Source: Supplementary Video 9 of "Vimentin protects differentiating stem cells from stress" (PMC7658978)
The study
The authors compare normal and vimentin-knockout mouse embryonic stem cells, pluripotent or differentiating, with and without protein-folding stress, and film vimentin together with aggregation-prone proteins in live cells.

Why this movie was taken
It follows vimentin and one aggregation-prone model protein, AgDD, in the same living cell. Cells were infected with lentivirus to express an anti-vimentin chromobody tagged with RFP (vimentin, red), AgDD tagged with GFP (appears yellow to green here) and H2B-iRFP (chromatin, marking the nucleus). The legend says H2B is shown in white, but the nucleus is blue in this file. Single panel, one cell in view in the first and last frames. The legend gives frames 10 min apart; the file has 172 frames, with no printed clock or scale bar, so the total duration is uncertain. The legend names no stress treatment, genotype or exact cell type; differentiating mouse embryonic stem cells are likely.

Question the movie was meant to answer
How are vimentin and AgDD distributed in the cell relative to each other and to the nucleus, and does this change over time?

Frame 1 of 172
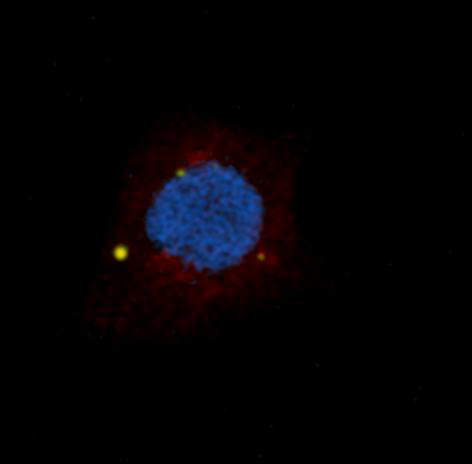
This cell is coping with misfolded protein, and so far its aggregates are few and scattered rather than gathered in one place. AgDD is an engineered, FKBP12-derived domain that, in other work, stays soluble with its ligand Shield-1 and quickly aggregates when the ligand is removed; whether that was done here is not stated. Cells usually refold or degrade such protein, or carry small aggregates along microtubules toward the centrosome, where vimentin can form a cage around an aggresome and help bring proteasomes there. The movie tests whether AgDD and vimentin come to share such a site beside the nucleus.

The nucleus is in interphase, since H2B fills one rounded, intact body with no condensed chromosomes. AgDD is concentrated in three compact foci: the largest lies well away from the nucleus toward the cell margin, and two smaller ones sit at or near the nuclear edge. The vimentin chromobody is weak and spread through the cytoplasm, with modest patches on opposite sides of the nucleus; some of the haze may be unbound chromobody. One small focus lies next to a vimentin patch, but the largest has no obvious vimentin coat, so no cage is evident yet.

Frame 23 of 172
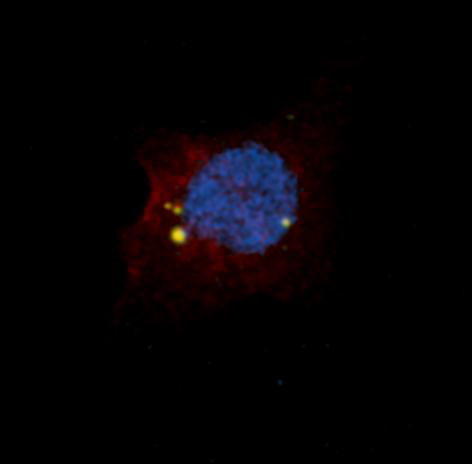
The cell is gathering most of its AgDD on one side of the nucleus, though the aggregates have not fused. The largest focus, first out near the margin, reaches the nuclear edge by about frame 7 or 8 (roughly an hour at the stated interval) and then stays close to it, in and out of contact. The nucleus also shifted toward it, so nuclear movement and cell reshaping contributed, perhaps alongside dynein-driven transport. A pair of small foci, resolved as two by frame 3, travels around the nuclear rim and ends close beside the large one. Nuclear rotation alone does not explain this, because the large focus barely changes its angle around the nucleus while the pair turns by about 70°. One focus stays behind on the opposite side and now overlaps the nucleus, probably lying above or below it. Summed AgDD signal in the foci rises by roughly 40%, so aggregates are growing as well as moving.

By frame 23 vimentin is stronger on the gathering side, especially between the foci and the inward-curved cell edge. It shares the region without coating individual foci, and could partly reflect cytoplasm compacted by the change in cell shape. H2B still shows interphase.

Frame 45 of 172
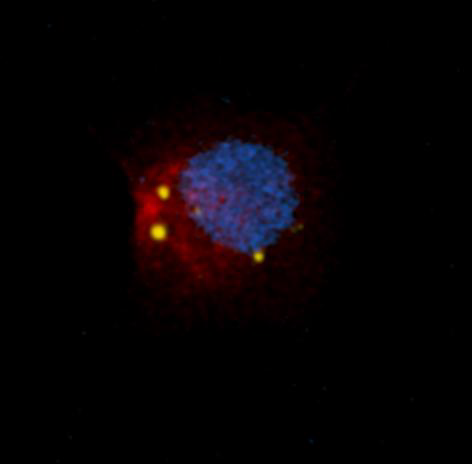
The cell is consolidating its AgDD further. The pair of small foci beside the large one becomes a single, brighter focus by frame 24 and stays so to frame 45, which suggests they fused or stuck together. It remains separate from the large focus, with their spacing widening and then narrowing again.

The focus left on the opposite side moves along the nuclear rim toward the cluster, a net turn of about 45°. A fainter focus, apparently the same one throughout, crosses above or below the nucleus between about frames 34 and 45, also toward the cluster. Their convergence by different routes favours directed transport, perhaps dynein toward an unlabelled centrosome, over nuclear rotation alone.

Vimentin shifts around the nucleus, then concentrates beside the two main foci by frame 45. It is strongest toward the cell edge, so cytoplasmic compaction could contribute, and neither focus has a closed cage. The large focus has now left the nuclear edge, so it is not stably anchored there.

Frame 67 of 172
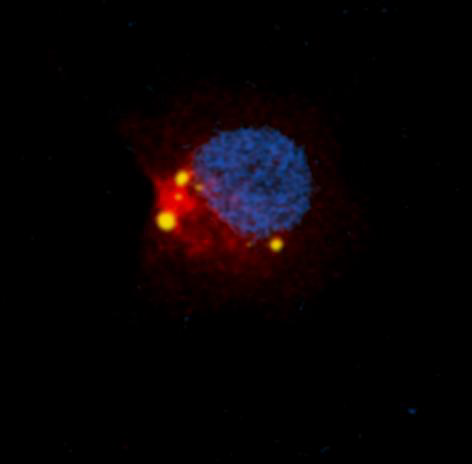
The cell is still bringing AgDD to one site beside the nucleus, and vimentin is now densest there. A small focus apparently goes from the far side of the nucleus over its top (frames 49 to 60) and reaches the nuclear edge by the cluster at frame 67. Another seems to go the opposite way round, reaching the lone focus by frame 63. Opposite routes argue against simple nuclear rotation and fit motor-driven transport, perhaps along microtubules. The lone focus has stalled, so collection is uneven.

A third small focus moves with the vimentin-rich patch and ends inside it, between the two main foci. These come closest around frames 56 to 59 but separate again without fusing, perhaps because they are solid or held apart.

Vimentin brightens in this patch at frames 60 to 63, when the nearest cell edge is about half a nuclear diameter away, so compaction alone is a weaker explanation. The haze in the rest of the cytoplasm does not fall as the patch brightens, so the site is gaining label rather than simply draining its surroundings. By frame 67 vimentin fills the space between the foci, more a shared zone than a closed cage around each.

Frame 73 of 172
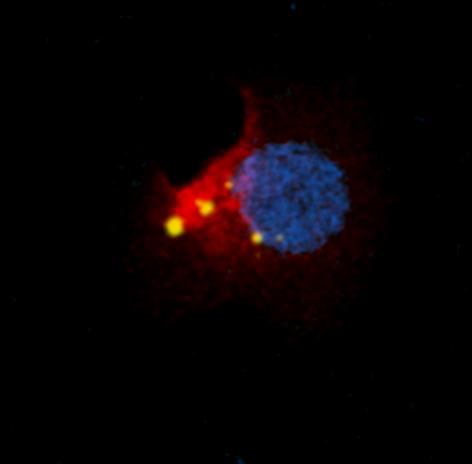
The cell keeps collecting AgDD at the vimentin-rich site. The lone focus is no longer stalled: it slides about a sixth of a turn along the nuclear rim, roughly halving its distance to the nearer main focus. Two small companions travel less evenly, one ending below the nuclear edge, the other overlapping the nucleus. The lone focus turns much further than the small focus at the nuclear edge near the cluster, so rotation alone again falls short; motor-driven transport is one possible cause.

The small focus between the main pair reaches its neighbour at frame 69. It is indistinguishable at frames 70 to 71 but reappears as a bump, so it probably docked without fusing, as a solid aggregate might.

As the nucleus shifts away, the main foci stay with the vimentin patch, suggesting they are held there rather than by the nucleus. Vimentin also extends along the deeply retracted, concave cell edge at frames 72 to 73, where compaction or cortical tension may contribute. The patch stayed bright at frames 69 to 70, when the margin had partly eased back from it, so it does not simply follow the edge.

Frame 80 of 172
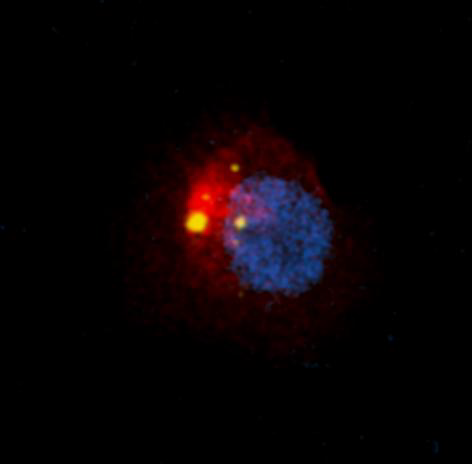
The cell now brings its two main AgDD foci together. They close in through frame 75, touch at frame 77, form one oval outline at frame 78 and look nearly round at frame 79. The smaller focus enters this outline from the side facing the nucleus, yet by frame 80 the outline bulges slightly on the opposite, outer side. That fits the smaller aggregate passing above or below the larger one better than coalescence. The small docked focus separates by frame 74 and stays inside the vimentin patch, confirming that it had not fused.

The lone focus swings around toward the cluster by about 70° and comes to overlap the nucleus, and the small focus at the nuclear edge turns the same way by about 45° and is carried off the vimentin patch. Because they turn in the same direction, nuclear rotation or perinuclear flow may explain much of this movement, leaving less need for targeted transport.

The indented edge rounds out, yet vimentin stays dense between the merged outline and the nucleus. Edge compaction therefore cannot be sustaining the patch, which flanks the aggregates without clearly caging them.

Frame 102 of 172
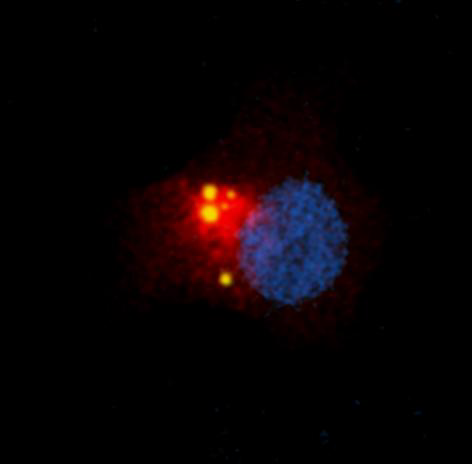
The two main AgDD aggregates separate cleanly again by frame 82, with the smaller now on the outer side of the larger instead of the side facing the nucleus. They had therefore passed over one another in depth rather than fused. They stay in or near contact from about frame 86 to 100, then part by frame 102, both still round. Prolonged contact without merging suggests solid-like particles held near each other, perhaps by the surrounding filament network.

The small focus previously carried off the vimentin patch comes back into it. It overlaps its neighbour around frame 98, and the two are resolved again at frame 102, so vimentin now shares its dense juxtanuclear zone with four AgDD foci. Between frames 87 and 91 the cluster, patch and lone focus all shift the same way around the nucleus, consistent with collective perinuclear movement. The lone focus briefly borders the patch around frames 90 to 94 but then ends outside it, so capture is incomplete.

The vimentin zone persists while the cell edge repeatedly reshapes, favouring a stable organizing site, possibly centrosomal. Dense vimentin borders the group on most sides but not all. H2B remains interphase.

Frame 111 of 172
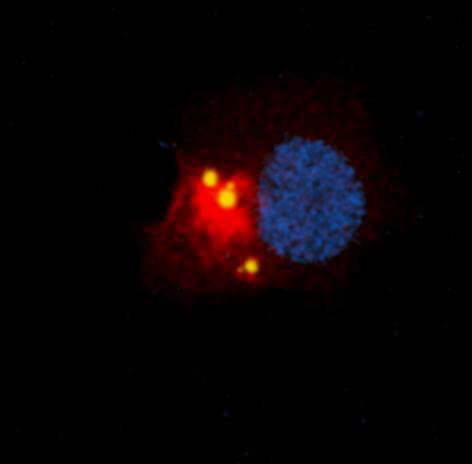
The cell strengthens the vimentin-rich zone beside its nucleus, and AgDD is held there as separate particles. The brightest part of the patch grows by about a third between frames 102 and 107, and by frames 107 to 109 it looks star-shaped, with short extensions toward the nucleus and lone focus, as expected if filaments converge on a perinuclear center, probably centrosomal. The larger main focus now sits inside it, with dense vimentin on every side in this view from frame 106, while the other stays at its outer border with dense vimentin on only part of its outline. The cell edge indents near the lone focus at frames 106 to 107 and closes in on the patch's outer side from about 108 to 111. That later approach may add to the signal but does not explain the earlier broadening.

The two small foci in the patch approach each other at frame 103. Only one is resolved from frame 105; the other may have joined a neighbour or left focus. The survivor touches the larger focus, disappears into it at frame 108 and re-emerges, again suggesting contact without fusion.

The lone focus has a tiny companion that separates and returns, but comes no closer to the main pair, and from frame 108 it starts to part from the nuclear edge.

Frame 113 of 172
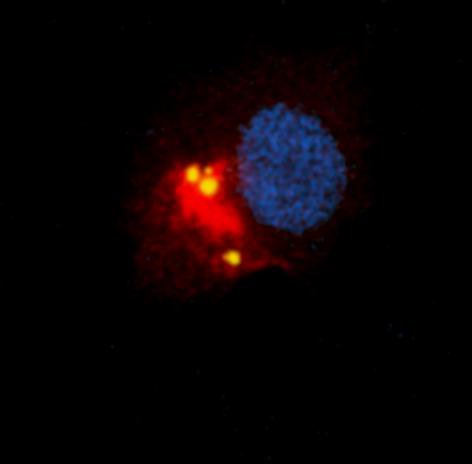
The cell keeps its vimentin-rich zone intact while its margin reshapes. The indented edge that had closed in on the patch fills out again by frame 113, yet the bed stays as large and bright, so edge compaction is not what sustains it. The margin near the lone AgDD focus indents again, and a thin vimentin line appears along it, which probably reflects filaments bundled or crowded at that retracting edge.

The nucleus moves further than the aggregates, and the patch stretches alongside it toward the lone focus. The main AgDD foci travel with the patch, supporting their retention in the vimentin network rather than on the nucleus. The lone focus is left behind too: its gap from the nuclear edge widens from about a quarter to nearly half a nuclear diameter, so it no longer follows the rim. The main foci lie toward one end of the bed, leaving much of the densest vimentin free of AgDD: a shared zone rather than a shell around each particle.

The two main foci draw together until they nearly touch, while the small focus pulls slightly off the larger one, again without fusing. The lone focus regains contact with its tiny companion but comes no closer to the cluster.

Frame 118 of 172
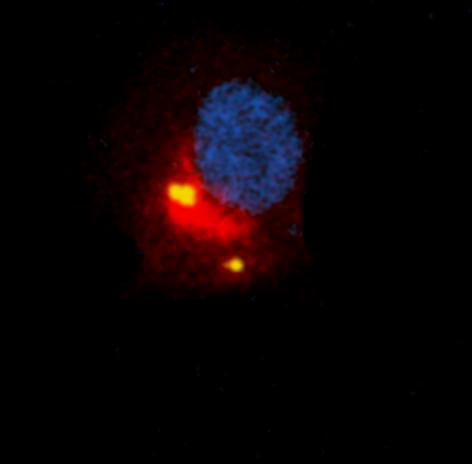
The cell presses its AgDD and vimentin into a tighter site against the nucleus. The two main foci draw together, touch by frame 117 and form one body by frame 118. It is still two-lobed, and earlier contacts reversed, so this is close packing or overlap in depth rather than proven fusion. The small focus beside them is lost at frames 114 to 115, returns at 116 and vanishes again, probably hidden against the larger focus.

The nucleus moves up to the vimentin patch, which reshapes from an oblique band into a crescent along the nuclear edge, slightly overlapping it. The cluster and lone focus swing around the nucleus by similar angles, as expected if the nucleus moves past a cytoplasmic assembly, so this needs no separate transport of each particle. The lone focus gets no closer to the cluster.

The indentation near it fills out by frame 115 and its thin vimentin line fades, supporting transient edge crowding, whereas the juxtanuclear patch persists.

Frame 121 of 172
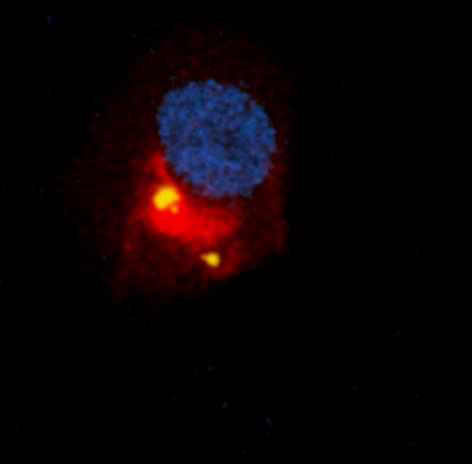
The cell keeps its AgDD as a tight packet of distinct particles in the vimentin bed. The small focus hidden at frame 118 re-emerges at 119 and stays attached to the packet, so it had not been absorbed. The two main foci pivot around each other, show a clear notch at frame 120, then look like one compact body at 121. Because the notch had just reopened, this again fits solid-like particles jostling or overlapping in depth better than proven fusion.

The nucleus rounds up and moves further than the cluster, while the vimentin patch persists with a spur along the nuclear edge, supporting retention of AgDD by the cytoplasmic network.

The lone focus, with its companion, now comes modestly closer to the cluster, by about 15%. Faint vimentin extends from the patch around part of it, perhaps the start of incorporation, although nearby edge retraction could also push it inward. A thin vimentin line at another concave edge appears by frame 119 and fades by 121, again suggesting transient edge crowding.

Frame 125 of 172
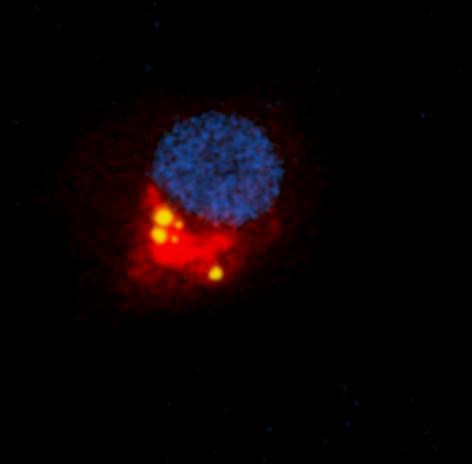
The AgDD packet loosens back into separate particles inside the vimentin bed, confirming that the compact body at frame 121 was not a fused aggregate. The two main foci become two-lobed at frame 122, are distinct by 123 and edge apart, each still round, through 125. Two small foci also resolve beside them. One probably corresponds to the particle lost around frame 105, so it is more likely to have been hidden than absorbed. This fits solid-like aggregates confined together, perhaps by vimentin, without coalescing.

The nucleus, main AgDD cluster and vimentin patch move about the same distance toward the lone focus, which moves only about half as far. The patch's edge therefore comes to border that focus, more because the perinuclear assembly shifts than through selective transport of the aggregate. Its tiny companion separates at frame 122 and is no longer distinct by 125, probably docked or hidden. Vimentin remains dense and now surrounds the inner small focus on every side in this view, while the main pair is still open along part of its outline. H2B remains interphase.

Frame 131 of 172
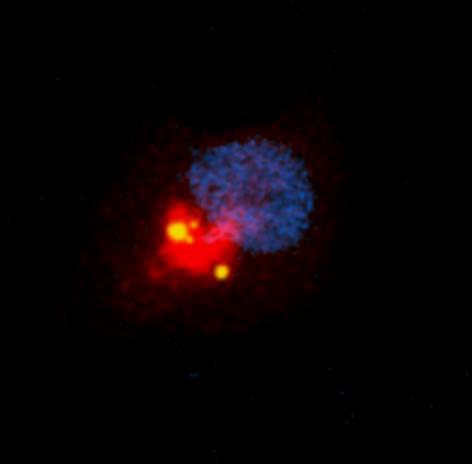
The cell draws its vimentin-rich zone into a more compact mass as the nucleus slides over its edge. The nucleus moves more than twice as far as the AgDD cluster, and vimentin overlaps it faintly from frame 127 and strongly by 131. Filaments therefore probably extend above or below the nucleus, or press into a shallow dent where its outline looks flattened. The cell margin indents behind the moving nucleus by frame 131, so contraction there might help push it. Cytoplasm still extends beyond the patch on its outer side, so edge compaction does not readily explain the dense vimentin.

The two main foci stay distinct through frame 128, touch at 129, form an oval at 130 and look like one body at 131. Earlier mergers reversed, so overlap in depth remains as likely as fusion; both small foci beside them stay separate.

The lone focus, which barely moves, ends about 15% closer to the cluster and touches the patch, mainly because the cluster shifts toward it. It is still not enclosed.

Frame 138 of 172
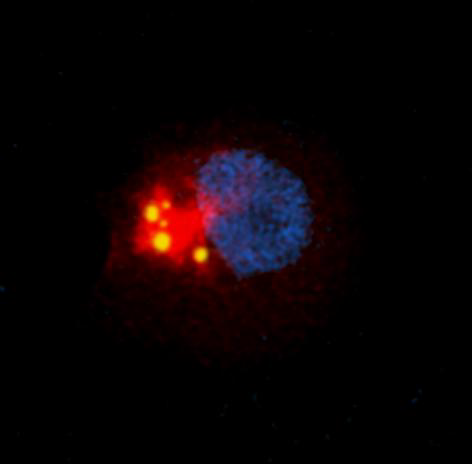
The cell again separates its AgDD aggregates while keeping them in one vimentin bed, so the single body at frame 131 had not fused. The two main foci form an elongated body at frame 132, become two-lobed at 133 and are apart by 136, each still compact. They emerge in reversed order, the larger now where the smaller had been, so they must have passed over or around one another. Two small foci are again resolved beside them from frame 136. Dense vimentin now extends all round the larger focus and nearly all round the smaller one in this view, a shared enclosure rather than a separate shell on each.

The nucleus develops a shallow notch facing the patch. The vimentin overlap narrows to a wedge there by about frame 135, then recedes toward the nuclear edge. This fits a dense juxtanuclear assembly denting the nucleus, as aggresomes in other cells sit in a nuclear bay (PMC9440096), although nuclear sliding or rotation could also change the overlap.

The lone focus stops lagging, swings around the nucleus further than the cluster and is back at the nuclear rim by about frame 134. It now sits against the patch with faint vimentin on its far side, suggesting partial incorporation. The outer cell edge closes in by frames 137 to 138, so crowding may contribute late, but the patch was already dense.

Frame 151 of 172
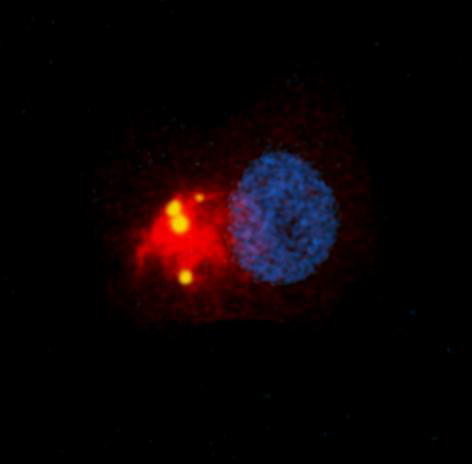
The cell keeps its AgDD with the vimentin bed as the nucleus moves away. The lone focus, which had come back to the nuclear rim by about frame 134, parts from it again by about frame 142 and stays at the patch border as its gap from the nucleus widens to about half a nuclear diameter. It is therefore probably held now by cytoplasmic filaments rather than the nucleus. It first nears the larger main focus, then drifts out beyond its starting distance, so it has not been drawn into the core.

The main foci steadily close in after frame 142 and touch by frame 151. The small focus between them is no longer resolved, probably hidden or docked, while the other small one moves toward the nucleus.

The nuclear notch smooths out by frame 140 while vimentin still touches there, weakening the idea of sustained denting. A vimentin strand along the concave outer edge at frame 140 shortens to a stub, probably a transient bundle, whereas the patch persists. Dense vimentin surrounds the larger focus at frames 139 to 142; by 151 the pair lies nearer the bed's border, with dense vimentin on most of its outline.

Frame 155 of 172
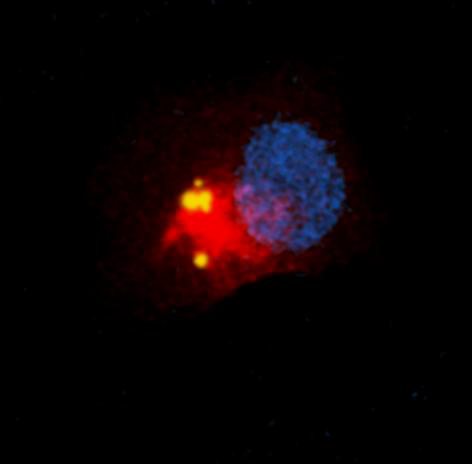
The cell turns its AgDD packet within the vimentin bed, again without fusing it. The two main foci overlap into a compact body at frame 153, then show two lobes again by 155, the smaller having swung about a quarter turn around the larger. The small focus that was hidden between them probably re-emerges as a bump at frame 154, and the other small focus closes in on the pair. This fits solid-like particles rolling over one another while confined, although overlap in depth also contributes.

The separation from the nucleus now partly reverses. The packet and patch shift toward it, and vimentin overlaps more of the nuclear edge by frame 155, probably above or below it. The lone focus moves with the patch, its spacing from the packet nearly unchanged, supporting a shared cytoplasmic hold rather than further collection.

The cell edge beneath the nucleus indents steadily from frame 152 as the nucleus moves away from it, so contraction there may help push the nucleus. Crowding could strengthen vimentin along that side, but the dense core was already present.

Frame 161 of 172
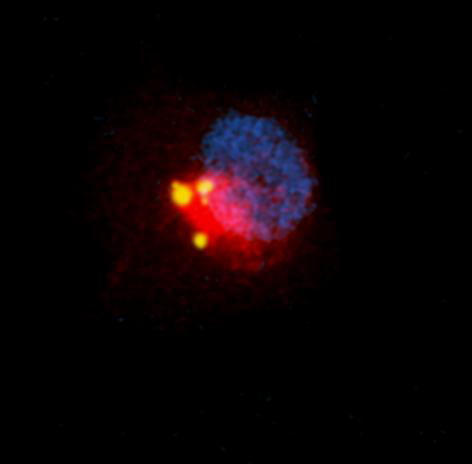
The cell contracts its vimentin bed into a compact mass as the nucleus moves back over it. The bed's outward spur shrinks away by about frame 159. Vimentin covers more of the lower nucleus by 161, so filaments probably lie above or below it.

The lone AgDD focus first lags, then moves inward from frame 158 as the bed contracts, ending about 20% closer to the large focus. This fits a shared filament hold better than independent transport, though nuclear crowding could contribute.

The two main foci part by about frame 157 and keep separating, so their compact body at 153 had not fused. The smaller one overlaps the nuclear edge by 160 to 161, with the small focus still attached to it, while the other small focus swings around to dock on the large one. AgDD thus changes partners without coalescing.

The indented cell edge fills out after frame 156 and its vimentin strands fade, whereas the bed stays dense, again without a closed cage.

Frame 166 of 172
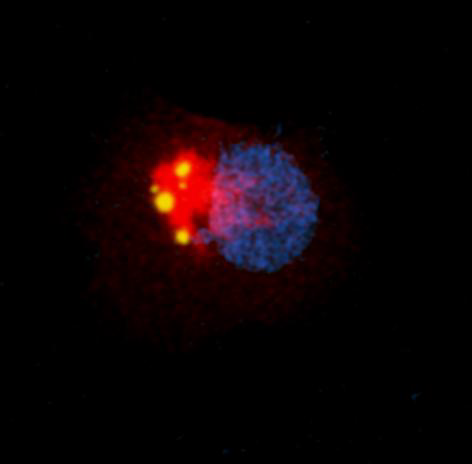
The cell shifts its vimentin bed from partly overlapping the nucleus to a broad mass beside it, and the AgDD particles spread out within it. The nucleus moves further than most of the foci, so its sliding past the bed explains much of this change. The two main foci move about 60% further apart, and vimentin now surrounds the smaller one and its small companion, although the large focus remains at the bed's outer border.

The other small focus leaves the large one by frame 163, moves beyond the bed at 164 and returns against it by 166. Its attachment was therefore reversible, and short-range transport or cytoplasmic flow could explain the round trip. The lone focus comes about 20% closer to the large focus and touches a vimentin extension, but is not enclosed.

By frames 165 to 166, a small H2B-positive protrusion appears at the nuclear edge facing the lone focus. It may be a nuclear bleb drawn out or squeezed by cytoskeletal forces; H2B otherwise remains interphase.

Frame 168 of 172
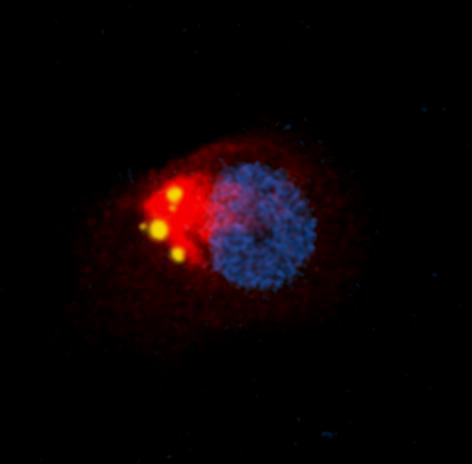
The cell margin retracts toward the vimentin bed, and the bed, its AgDD and the nucleus shift together away from it. The main AgDD foci keep their spacing while moving further than the nucleus, which fits cortical contraction or cytoplasmic flow carrying a linked filament-aggregate assembly. A faint vimentin line at the retracting edge in frame 167 spreads into a broader haze by 168, again suggesting brief edge crowding.

The lone focus moves less than the large one, so the gap between them closes by about a quarter, mainly because the cluster advances toward it. It lies along a vimentin extension but remains outside the dense core. The small focus beside the large one swings to its outer side without merging, as a solid-like particle would.

The H2B-positive protrusion shortens to a bump at frame 167 and is gone by 168, so it was a transient deformation or bleb rather than a lasting fragment. Vimentin overlap with the nucleus also weakens and narrows, probably as the two slide past each other. Dense vimentin surrounds the smaller main focus on every side in this view, while the large one is still open at the bed's outer border.

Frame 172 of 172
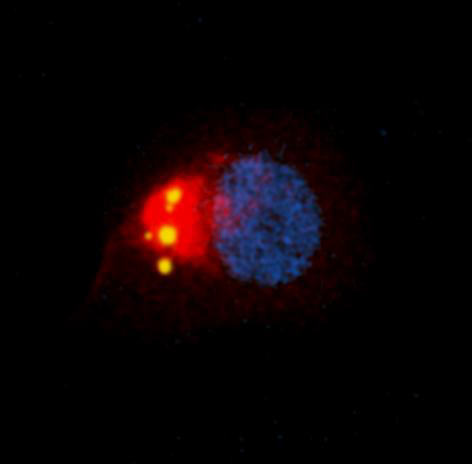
The cell rounds its vimentin bed into a compact mass, and the large AgDD focus moves from its outer border to inside it. By frame 172 dense vimentin surrounds both main foci on every side in this view, as a shared cage-like mass rather than a separate shell on each; whether it closes above and below them cannot be seen. The vimentin extension beside the lone focus withdraws, leaving that focus just outside the bed. It came about 15% closer to the large focus by frame 170, but that gain is lost by 172, so its association stays loose. The main foci keep their spacing, and the small focus beside the large one remains a separate particle at the bed's outer edge, as expected for solid-like particles confined but not fused.

The nucleus draws slightly away, and its vimentin overlap shrinks to a narrow edge zone. The outer margin retracts into a concave edge with a thin vimentin line, probably crowded or bundled filaments.

Over the movie, scattered AgDD came to share a persistent juxtanuclear vimentin zone as separate particles, with the two main ones finally enclosed in it. This one cell cannot show whether vimentin gathered or retained them, and the centrosome remains inferred.

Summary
The cell collected scattered AgDD aggregates into one vimentin-rich zone beside its nucleus and kept them there as separate particles. At the stated 10 min interval (total about 28 h, uncertain), three foci lay apart in weak, diffuse vimentin at frame 1. The largest first reached the nuclear edge after about an hour, and small foci converged by different routes over the first 11 h (to frame 67), perhaps by motor-driven transport, with nuclear movement and cell reshaping contributing. Vimentin had become dense between the main foci by about 11 h and kept building: its total signal roughly tripled, and the bright bed came to hold nearly half of it, while the haze elsewhere stayed the same. The main foci repeatedly touched and parted (for example frames 77 to 82, 121 to 125 and 129 to 136), twice emerging with their order reversed, so they had passed over one another in depth rather than fused. The vimentin zone persisted while the margin indented and refilled and the nucleus slid past, so edge compaction does not explain it. The lone focus left the nuclear rim between about frames 108 and 113 (18 to 19 h), returned by frame 134 and left again by frame 142, staying near the zone's border at the end. The nucleus stayed in interphase.

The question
The movie answers the descriptive question clearly for this cell. AgDD and vimentin begin largely apart (frame 1), then share one side of the nucleus (frames 23 to 67), and this arrangement lasts to frame 172. Their overlap is regional at first: foci lie within or along a vimentin bed that extends beyond them. Later the bed encloses them as a group. Dense vimentin surrounds the larger focus at about frames 106 to 112 and 139 to 142, and both main foci at frame 172, while the lone focus stays just outside. This fits a vimentin cage in the sense of a shared enclosing mass, the authors' own reading; a separate shell around each aggregate is not seen, but the vimentin signal saturates and depth is not shown. Frames 67, 138 and 172 show this best. The movie only partly addresses mechanism. In the study's vimentin-knockout movie (Video 4, a different protein, synphilin), the chromobody forms no patch and aggregates stay spread around the nucleus until division, consistent with vimentin helping to gather them. In cells without an aggregation marker (Video 1), vimentin still gathers beside nuclei, so the bed need not be a response to AgDD.

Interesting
1. AgDD particles touch for hours without lasting fusion of the main pair, although in other cells newly formed agDD structures coalesce into larger amorphous aggregates (PMC11648907). They may be solid by this stage, or vimentin may hold them apart. I am fairly confident the pair did not fuse, and less sure how much of the contact was real rather than overlap in depth. FRAP, three-dimensional imaging and AgDD in vimentin-knockout cells would test this.

2. The cell shows no net clearance of visible AgDD: its summed signal rises nearly fourfold, mostly in the first 12 h, and three foci become five. Continued synthesis and aggregation may outpace degradation, or collection may store rather than destroy AgDD. In other cells, low agDD loads are removed by the proteasome while high loads persist, often near the nucleus (PMC11648907). Confidence in the rise is good and in its cause low, because foci leave focus, bright signals saturate and the lentiviral reporters may still be accumulating. Volumetric measurements with translation or proteasome inhibitors would help.

3. AgDD foci often move with the vimentin bed while the nucleus moves differently (frames 113, 118 and 151), and the lone focus alternates between lying at the nuclear rim and staying with the bed. Filaments may tether aggregates, but cytoplasmic flow is an alternative. I am moderately confident in the shared movement and less so in tethering. Labelling the centrosome and microtubules, then acutely disrupting vimentin or dynein, would separate these.

